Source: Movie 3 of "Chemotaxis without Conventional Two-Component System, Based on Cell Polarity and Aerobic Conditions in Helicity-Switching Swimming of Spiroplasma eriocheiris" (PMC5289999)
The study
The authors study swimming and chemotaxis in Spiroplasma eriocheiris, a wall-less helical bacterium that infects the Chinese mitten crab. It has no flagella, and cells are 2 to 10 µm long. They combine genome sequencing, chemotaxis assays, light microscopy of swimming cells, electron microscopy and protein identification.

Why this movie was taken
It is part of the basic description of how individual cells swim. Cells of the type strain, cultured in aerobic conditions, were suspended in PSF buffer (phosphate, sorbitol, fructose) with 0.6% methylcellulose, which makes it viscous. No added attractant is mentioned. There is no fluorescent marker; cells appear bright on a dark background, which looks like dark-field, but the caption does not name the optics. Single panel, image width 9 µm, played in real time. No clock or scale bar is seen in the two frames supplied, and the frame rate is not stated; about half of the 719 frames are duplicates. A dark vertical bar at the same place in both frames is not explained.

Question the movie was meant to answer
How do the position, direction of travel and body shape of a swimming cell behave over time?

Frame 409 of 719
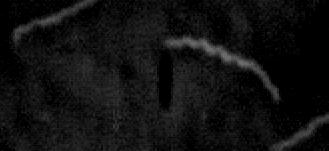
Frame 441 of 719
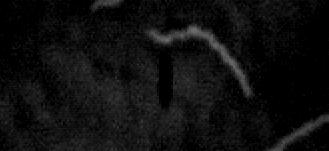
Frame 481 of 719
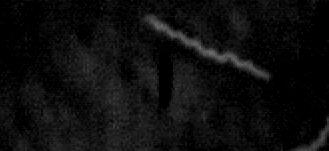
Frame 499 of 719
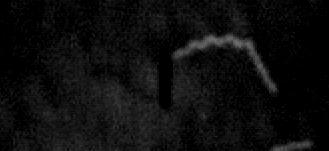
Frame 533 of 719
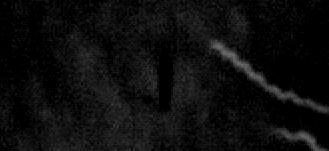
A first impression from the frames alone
A kink can turn back partway along the body, taking the swimming direction with it. Seen: from 441 to 452 the main bend keeps the same sense but lies about 2.3 then 1.3 µm behind the old front, and the cell backs up. By 472 the bend is about 2.9 µm behind the front and the cell has stroked forward (notes 12-13). A second backtrack follows: from 493 to 499 the sharp bend slips from about 2.0 to 1.5 µm behind the front, and scallops reappear on part of the smooth arm. Established: spiroplasma kinks are usually described as one-way, pole-to-pole events in which a second kink restores the first helix state. Inference: the boundary in the internal ribbon may be reversible and can move either way from mid-body. That would be a way to reverse without starting a new kink at the other pole.

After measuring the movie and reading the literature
A swimming bacterium's kink can turn back mid-body
In one corkscrew-shaped Spiroplasma cell, a bend ran back along the body towards the end it came from, paused, then set off again, and the cell moved backwards and then forwards in step; this was seen cleanly once, and a 2021 review had already stated that these kinks can reverse.

Two limits come first. Handedness on either side of the bend was not read, and a clean turnback was seen once: 1 of the 2 reported events, in one cell of one movie.

Spiroplasma swims by sending a kink, thought to mark the border between left- and right-handed helix, down its body; the cell moves opposite to the kink. The first reader proposed that a kink turned round part-way and took the swimming direction with it.

I traced the cell in each kept frame and located the bend by curvature and by a two-line fit. From 443 to 457 the bend moves from body fraction 0.43 towards the right end (0.70), parks until about 465, then runs left to 0.21 by 473, with the same bend sense. Parked scatter is 0.016 of body length. On these legs the cell shifts -35, +1 and +24 pixels, and both ends move, so this is more than bending. Across the movie, kink and cell velocity are anticorrelated (rho -0.60, n=118 steps, outside the shifted-time null; -0.82 in the window), though the steps come from one cell and are not independent.

Some measurements go the other way. The bend angle falls from -57 to about -23 degrees in the park, an opposite-sign band lies near mid-body, and the inbound leg at 435-447 jumps about as another bend leaves at left. A bend that fades and re-forms is therefore not excluded. I put a single turning bend at about 70%.

The second event is weaker: the bend slips from 0.40 to 0.53 (491-499) and the cell backs by 7 pixels, but two curvature peaks appear from 501. I give it 40%. Two other candidates in this movie were rejected. None of four other movies gave a confirmed repeat, but the detector missed the known event, so this does not show absence.

That the bend is a helix boundary, and that an internal ribbon reverses, is inference; smooth and scalloped arms may also reflect roll or focus.

The source paper's Fig. 4B shows reversals from this movie with kinks marked, but not this window and not one kink turning back. The concept is in print: a 2021 review says the kink sometimes reverses its travelling direction, that swimming reverses with it, and that this shows reversibility of the conformational change. S. citri work reports motion opposite to the kink and occasional backward pushes. What is left is one measured track of a mid-body turn.

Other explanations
1. One bend fades and another of the same sense forms nearby. For: the angle falls from -57 to -23 degrees in the park (event 1); two same-sign peaks from 501 (event 2). Against, event 1: peak curvature stays at -0.045 to -0.058 while parked and position changes in order over 447-473. About 20% (event 1), 45% (event 2).

2. Passive flexing, or body roll moving the projection of a fixed 3D bend. Against: both ends translate, and rho is -0.82 in the window. About 7%.

3. Disturbance by a neighbour or the dark bar. Against: no neighbour touches the cell over 441-473 and the cell only skims the top of the bar. About 3%.

4. Tracking or encoding artefact. Against: visible by eye; parked scatter 0.016. Below 1%.

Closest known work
Nearest: PMC8432965 (opened, passages; its figures could not be viewed), a review co-authored by Miyata. It says 'Sometimes cells reverse the direction of kink traveling, resulting in swimming reversal', 'The kink sometimes reverses the traveling direction to achieve chemotaxis, suggesting that cooperativity is not completely directed (Liu et al., 2017)' and 'It also sometimes changes its traveling direction, showing the reversibility of the conformational changes'. Same: the behaviour, its link to swimming and the inference of reversibility, with the source paper cited for it. Left as new: only a measured track of one bend turning at mid-body; the passages do not say whether a reversal is the same kink turning or a new kink from the other pole.

PMC6244147 (opened, passages): S. citri moves opposite to the kink, and a few events push it backwards; no same-kink turn described.

PMC9710875, PMC9663586, PMC13310574, PMC13310577 (opened, passages): no mid-body turnback in the passages returned.

Nakane et al. 2020 (PMC7099143) is not in the open collection. Shaevitz et al. 2005 was not read.

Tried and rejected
The automatic turnback detector missed event 1, and its three main-movie hits were at other frames, so it shows neither repeats nor absence. Its Movie 1 hit and the Movie 4 stuck-cell hits did not survive viewing; three other Movie 4 hits were not viewed. Two other U-like tracks in the main movie (~43-79, ~585-623) involve two bends at once, or the dark bar cutting the cell, and were not counted. Handedness and a scallop-amplitude map were not attempted.

